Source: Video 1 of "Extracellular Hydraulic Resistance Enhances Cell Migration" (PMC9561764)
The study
The authors culture mammalian cells, mainly the human breast cancer line MDA-MB-231, on flat glass in media of different viscosity, and test what the actin cytoskeleton, ion transporters, water flux and calcium contribute to cell migration.

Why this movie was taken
It is part of the basic comparison of single-cell migration in ordinary medium (DMEM, about 0.001 Pa.s) and in medium thickened with methylcellulose (MC; 0.25 to 1%, up to about 1 Pa.s). The cells are most likely untreated MDA-MB-231. Imaging is DIC (transmitted light, no fluorescent marker) with a 10x objective. Two fields are shown side by side; they are not labelled. Probably the left is DMEM and the right is 1% MC, but the panel order and the MC concentration are not confirmed. There are 31 frames, 10 min apart, over 5 h; the printed clock (hours:minutes) runs from 00:00 to 05:00. Scale bar 100 µm.

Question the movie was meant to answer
Does the viscosity of the medium affect how the cells move on a flat surface, and if so, how?

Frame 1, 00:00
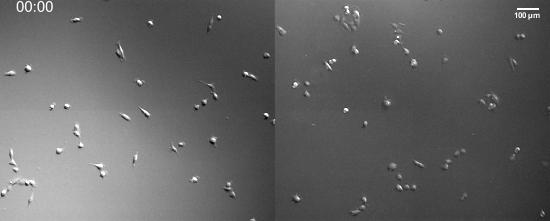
These are sparsely plated mammalian cells, most likely MDA-MB-231, a mesenchymal breast cancer line whose cells mostly crawl as individuals. To crawl, a cell polymerises branched actin against its front membrane, grips the glass through integrin adhesions, and uses myosin II to pull its rear free. Ion transporters such as NHE1 can add to this by drawing water in osmotically, and calcium tunes contractility and adhesion turnover. The experiment changes the load outside the cell: methylcellulose can make the medium up to about a thousandfold more viscous. Simple drag would predict slower cells, but cells may also sense the load and remodel their actin.

At time zero the populations already seem to differ. In the left field, probably DMEM, the cells are compact: many are round with strong relief, others are spindles, and one draws out a thin process like a retraction tail, so adhesion and polarity are limited to small areas. In the right field, probably MC, round cells are also present, but several single and grouped cells look broader and fainter, as flatter cells would. Uneven DIC shading could exaggerate this. If real, it suggests spreading began before filming, though time in MC is not given. Motility cannot be judged from one frame.

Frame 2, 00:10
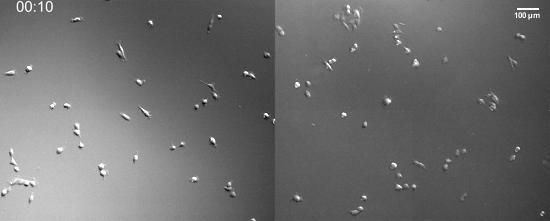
In the first ten minutes, cells in both fields remodel their shape, but those on the left hardly travel. There, a cell in the lower part of the field pulls in its pointed process and rounds up against its neighbour, probably as myosin II contraction outpaces weak adhesion. Another cell goes from round to oval. The cell with the long thin process keeps it while its body stays put, so the process looks anchored rather than part of a rear being actively pulled in.

In the right field, some cells shift further: one small round cell moves about 20 µm, and a few others move several micrometres while changing outline. Loosely attached cells could simply drift, so one step does not establish crawling. One broad, faint cell has become compact and bright, as if it contracted, so spreading in this field is reversible and not uniform. A speed difference that persists would argue against simple drag.

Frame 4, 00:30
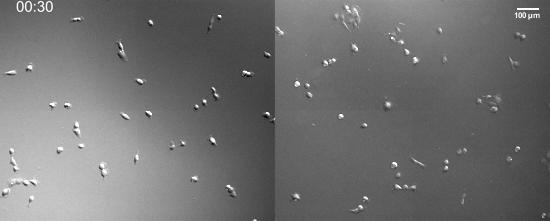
Contraction is now prominent in both fields, so rounding up is not specific to either medium. On the left, probably DMEM, the cell with the long process loses it within ten minutes and then rounds against its neighbour. This corrects my reading of a stably anchored process: its hold was temporary. Another spindle, well away from it, keeps its shape until 00:20, then collapses toward one end by 00:30. Such abrupt recoil fits myosin II tension overcoming adhesions at the tip, though neither myosin nor adhesion is imaged, and a cell rounding up to divide would look the same at first. Most other cells there barely travel.

On the right, probably MC, a spindle beside two round cells also becomes compact after 00:20, while another cell farther down lengthens into a thin spindle. The loose cluster toward the far edge becomes fainter and broader, probably through spreading. The small round cell that jumped earlier moves only about 15 µm more, mostly in the first step. The right field therefore looks more dynamic in shape, but sustained faster migration is not yet established.

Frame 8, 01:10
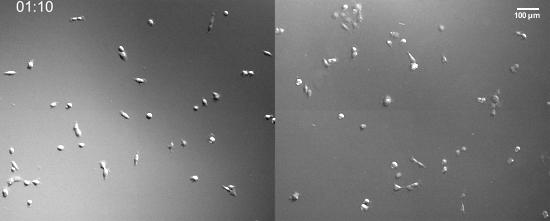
Cells in the right field, probably MC, both polarise and begin to move. Near the field's far border a faint doublet resolves by 00:40, and its lower cell elongates and glides away along its own axis, about 20 µm in the same direction by 01:10. Steady steps by an elongated cell fit crawling better than drift. A compact cell beside a bright round neighbour lengthens by 00:50 and is a thin spindle touching it by 01:00. Two round cells near the side edge also elongate and come to lie side by side. Actin protrusion against new adhesions would explain this, though neither is imaged. The upper group loosens as its cells separate, so contacts there are probably weak. A body that already showed two parts at 00:10 shows two lobes again by 00:50, so it is most simply a pair of cells sliding over each other.

On the left, probably DMEM, most cells stay within about a body width, though one of a group of three near the bottom draws out a point and one spindle rounds up by 01:10. A small round cell leaves its spindle neighbour only in the last step, jumping about 35 µm, which fits detachment and drift as well as crawling.

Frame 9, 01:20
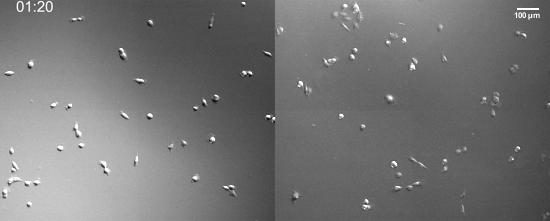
The small round cell that left its spindle neighbour on the left, probably DMEM, now travels roughly another 90 µm in ten minutes. That is far too fast for typical crawling in this line, so it has probably detached and is being carried by fluid. The spindle stays behind. Most attached cells in that field barely travel; in the group of three near the bottom, the pointed cell shortens while a flat one narrows to a taper.

On the right, probably MC, the spindle that had reached its bright round neighbour shortens into a faint oval beside it, so that polarity lasted only about twenty minutes. The neighbour becomes angular, perhaps starting to spread or being pulled through their contact. Lower down, a long thin spindle now has a clear waist and reads as two spindles lying end to end. Either two overlapping cells are pulling apart or a recently divided pair is separating; neither half rounds up. One cell of another touching pair shifts about 15 µm, and the end cell of a row of three draws away from the others. Protrusion and retraction still alternate in most cells, probably because adhesions turn over before polarity stabilises, but a few now keep a heading.

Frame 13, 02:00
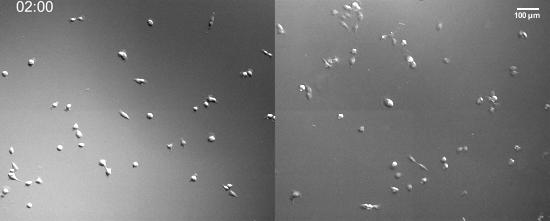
Several cells in the right field, probably MC, now keep a direction instead of only cycling shape. In the upper group, the small compact cell beside a faint neighbour moves about 30 µm in 40 minutes, while that neighbour narrows. The end cell of the former row of three goes on leaving its companions, covering about 40 µm in small, regular steps. Near the far border, the spindle shifts roughly 50 µm along its axis toward the field's limit, leaving a faint partner that stretches and then compacts. Such steady movement fits crawling, with front protrusion probably coupled to rear release. Most cells there still alternate: a touching pair repeatedly reshapes, and an upper spindle rounds by 01:40. The two spindles lying end to end stay joined by a thin bridge.

On the left, probably DMEM, two spindles collapse into round cells, which could be contraction over weak grip or rounding to divide. A touching pair, separate cells since the start, parts slightly and draws out a thin link, so the link is a tether at their contact, not a late division. Most others stay put. The right field's advantage now clearly includes displacement.

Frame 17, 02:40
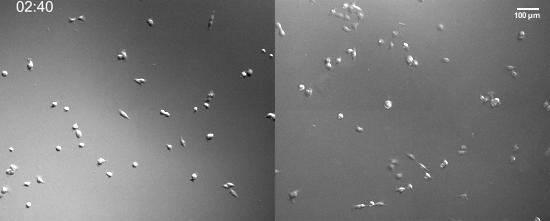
On the right, probably MC, a round cell becomes two. The bright body beside the lower group is smooth and round at 02:00-02:10, turns angular, shows two parts at 02:30 and is two faint, flatter cells by 02:40. Division followed by daughter spreading is the simplest reading, though a small lobe beside it earlier means a hidden second cell is possible. A group near the bottom draws into a slender chain with tapered ends. The cell that left the row of three keeps its heading until the tip of the lower of the two bridged spindles meets it. One cell shifts about 30 µm towards a neighbour, and a pair higher up rounds and parts.

On the left, probably DMEM, a cell loses its long process by 02:10 and becomes knobbly against its neighbours. The tethered pair separates. A spindle near the edge pinches into two small bodies that both round up, a late division or two cells parting. One round cell stays put until 02:30, then appears about 60 µm away with two lobes. It had no cell beside it, so division with loss of grip is more likely than collision: rounded mitotic cells of other types cannot reinforce new adhesions (PMC10104879).

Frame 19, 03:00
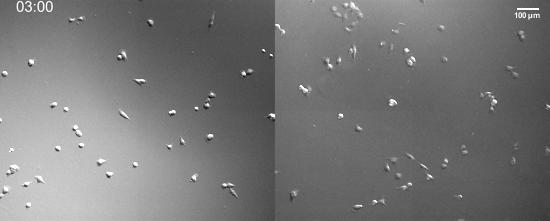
Cells in the right field, probably MC, keep making and breaking contacts as they change shape. The slender chain near the bottom separates by 03:00: the tapered cell at one end stays almost in place while its two companions shift away together by about 10-15 µm, so that contact was weak. Of the two cells that came from the bright round body, one stays broad and the other narrows to a spindle and moves off, as daughters regaining polarity would. Elsewhere two pairs draw together, an upper cell lengthens into a spindle, and a lower spindle contracts into a small body. This mix fits local changes in protrusion, contraction and adhesion rather than one response shared by all cells. The isolated bright round cell shifts about 20 µm and becomes lobed by 03:00, probably through blebbing, since it was already irregular around 02:10.

On the left, probably DMEM, the two-lobed body moves another 40 µm, resolves into two round cells at 02:50, then stops with them touching again. Since it came from a single sphere, the two are probably daughters that divided while loosely held. One pointed cell extends further, but most stay put.

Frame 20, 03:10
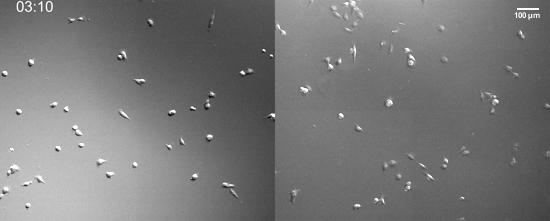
Cells in the right field, probably MC, elongate and contract at the same time within the same dish. The bridge between the two end-to-end spindles is gone by 03:10 and the upper one shortens at once, as if tension had been carried through the link. An upper spindle lengthens, a pair near the far edge narrows, and the cell that had met the lower spindle's tip is now pointed itself. Two tapered cells nearby shorten into compact bodies, so adhesion fails or is released elsewhere. The isolated bright cell loses its lobes and is a single round body again, about 15 µm away; that favours blebbing or another brief contraction.

On the left, probably DMEM, a round cell that was just inside the field's outer edge now sits roughly 90 µm further in. Crawling could not plausibly carry it that far in ten minutes, so it has probably detached and drifted. A compact cell beside the pointed one near the bottom draws out into a short spindle, showing that these cells can still polarise, but its attached neighbours barely travel.

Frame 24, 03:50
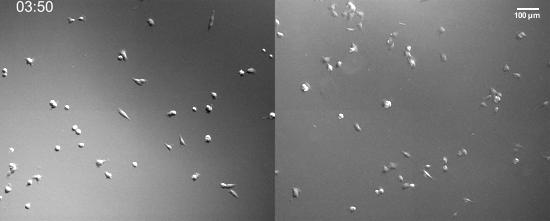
The detached cell on the left, probably DMEM, is carried on until it meets another cell and stops. It covers about 95 µm more by 03:20, then reaches a small oval cell by 03:30 and stays pressed against it. Probably cell-cell adhesion, or a late grip on the glass, captures it. At the field's edge, a cell that had stayed round for over two hours is two touching, smaller bodies at 03:50, probably a division. A tailed cell pulls in its tail and its spindle neighbour rounds by 03:30, although the former soon puts out a short new point. Most others barely travel.

On the right, probably MC, two touching cells that broke away from the chain travel together, about 40 µm in 40 minutes with every step in much the same direction, one of them elongated until it compacts at 03:50. This is active crawling kept up while in contact. A small round cell near the bottom becomes faint by 03:20, then draws out into a taper and shifts about 25 µm. Yet the long upper spindle shortens after 03:30 and is a compact, pointed body by 03:50, so polarity there still collapses readily.

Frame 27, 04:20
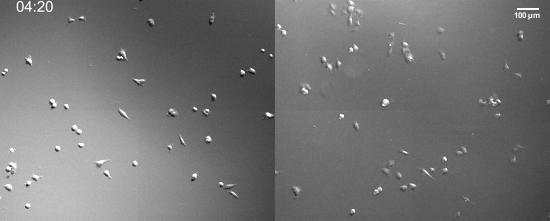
Cells in the left field, probably DMEM, can polarise without converting it into travel. Near the bottom, the tailed cell sharpens its process and its neighbour draws out a taper by 04:20, while another cell retracts its point by 04:00 and regrows one within twenty minutes; all three bodies stay nearly in place. This suggests that protrusion works but is not coupled to sustained traction and rear release. A round cell appears against the group at the edge by 04:00 and stays there, probably another drifting cell captured by contact. A spindle high in the field shortens and a smaller one rounds, so contraction continues.

On the right, probably MC, a bright cell within a tight group becomes faint and broader by 04:20, as if spreading, while two cells near the far edge become thin and pointed. From the nearby cluster one small cell moves away by nearly 30 µm in steps of much the same direction while the others rearrange, and a low pair loosens. The two companions that had crawled together now stall. Movement thus continues in short runs, passed from one cell to another, rather than as one long crawl.

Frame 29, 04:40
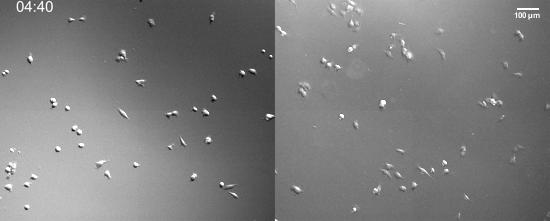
Cells in the right field, probably MC, are still turning compact or spread shapes into tapered ones, with mostly short displacements. Near the bottom, a faint angular cell narrows by 04:30 and is a distinct spindle by 04:40, while two broad cells in the lower cluster, the pair that came from one round body, draw out side by side. Protrusion along one axis, with contraction of the flanks, probably produces this. Higher up, three neighbours line up into a short chain as the outer cell reorients, while a low pair parts further. The small cell that left the cluster shifts about 20 µm, mostly in the first ten minutes, so its movement is not sustained.

On the left, probably DMEM, two tailed cells pull in their points by 04:30 and stay compact, so the regrown polarity near the edge was short-lived. The pair that appeared at 02:50 after drifting as one body again resolves into two touching lobes, then parts slightly, as daughter cells finding separate grips would. Most others stay put, still fitting protrusion that lacks firm traction.

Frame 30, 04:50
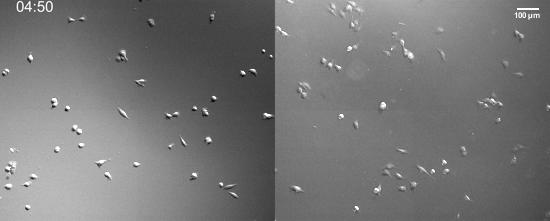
Cells in the left field, probably DMEM, are still reshaping almost in place. The oval body between two round neighbours shows two unequal lobes by 04:50. It has held two cells since one moved across from a neighbour and pressed against another around 03:20, so the lobes are most simply those two cells shifting over each other, not a division. The probable daughter pair that resolved earlier keeps a narrow waist and hardly separates further. Nearby, one cell bends into an arch and another rounds, which suggests local shifts in cortical tension and grip without coordinated rear release.

In the right field, probably MC, a faint cell below the cluster near the far edge contracts into a bright, compact body about 20 µm away, while a cell low on the opposite side sharpens its ends. The isolated bright cell becomes rounder but does not divide, so its earlier lobes still look reversible. Neither field gains a persistent mover in this interval.

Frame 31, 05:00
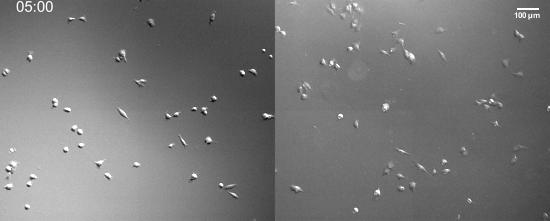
Cells in the right field, probably MC, end the movie still finding and losing grip. The compact cell below the far-edge cluster becomes faint and pointed, reversing its contraction ten minutes earlier. A spindle lower down lengthens, and a faint cell near the far edge extends toward its neighbour. Meanwhile, a small pointed cell near the bottom rounds up, and the isolated bright cell turns lumpy again, which favours repeated blebbing over division.

On the left, probably DMEM, one round cell shifts almost 40 µm toward an oval neighbour without polarising, so it was probably carried. Another elongates in place, while three tapered cells shorten or round, as if contraction exceeds grip.

Over five hours, right-hand cells were displaced about 13 µm per hour at the median against about 7 µm on the left, and the gap held in every hour. They were also somewhat more often elongated after the first hour. Slower motion from drag is therefore not what happened, if this field is MC. The long drifts seen only on the left fit a thinner medium, but two unlabelled fields cannot prove that viscosity is the cause.

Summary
A crawling cell couples actin protrusion and adhesion at its front to myosin-driven release at its rear. Most cells in both fields run that cycle only briefly. At 00:00 many cells on the left, probably DMEM, are round or spindle-shaped, while several on the right, probably MC, look flatter. Spindles in both fields collapse into compact bodies, as if contraction outpaces grip, though some rounding probably precedes division. On the right, cells re-elongate and several keep a direction: a spindle near the far border (00:30-02:00), the end cell of a row of three (about 85 µm from 00:50 to 03:00) and two touching cells that travel together (about 75 µm from 02:40 to 04:10). Left-hand cells also polarise, notably by 04:20, but their bodies hardly advance. Their largest shifts, about 90-100 µm in ten minutes at 01:20, 03:10 and 03:20, are probably drift of detached cells. Actin, myosin, adhesions, water flux and calcium are not imaged, so these mechanisms are inferred.

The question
Yes for the two fields shown; whether viscosity is the cause rests on the panel order. If the right field is MC, thicker medium did not slow the cells, as simple drag would predict. Median displacement over one hour is about 13 µm on the right and 7 µm on the left, and the right leads in every hour. From 10 to 60 minutes displacement grows about threefold on the right and just over twofold on the left, so right-hand cells also hold direction better. They are modestly more elongated after the first hour; spread area cannot be judged in this contrast. In other work on MDA-MB-231, viscous medium suppressed membrane ruffles, strengthened integrin engagement and spreading, and nearly doubled migration speed (PMC11507850), which matches the direction and size of this difference. The panels are unlabelled, there is one field each, and the right field looked different from the start.

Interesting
1. Polarity is short-lived, yet the right-hand cells turn it into travel more often. Spindles form and collapse within tens of minutes in both fields, and crawling comes in runs of one to two hours. Adhesion that matures faster under load could explain this. I am confident of the difference, less so of its cause. Image actin and paxillin together, vary fibronectin coating, and inhibit Arp2/3 or ROCK.

2. Some rounding is probably mitosis, not failed migration. A left-hand spindle rounds at 00:30, stays a sphere for two hours, shifts about 100 µm as it becomes two cells (02:40-02:50), and the two part by 05:00. Another becomes two at 03:50, and one on the right by 02:40. In other work on this line, cells round before division and show abrupt changes of motion during mitosis (PMC4049640). My confidence is moderate without chromosomes. Add a histone marker and score motility in interphase cells only.

3. Drifting cells on the left stop against other cells (03:30, probably 04:00). Contact may capture loosely attached cells, and thicker medium might limit such drift. Capture is plausible, but chance settling remains possible. Track beads alongside cells under controlled flow, and block candidate adhesion receptors.

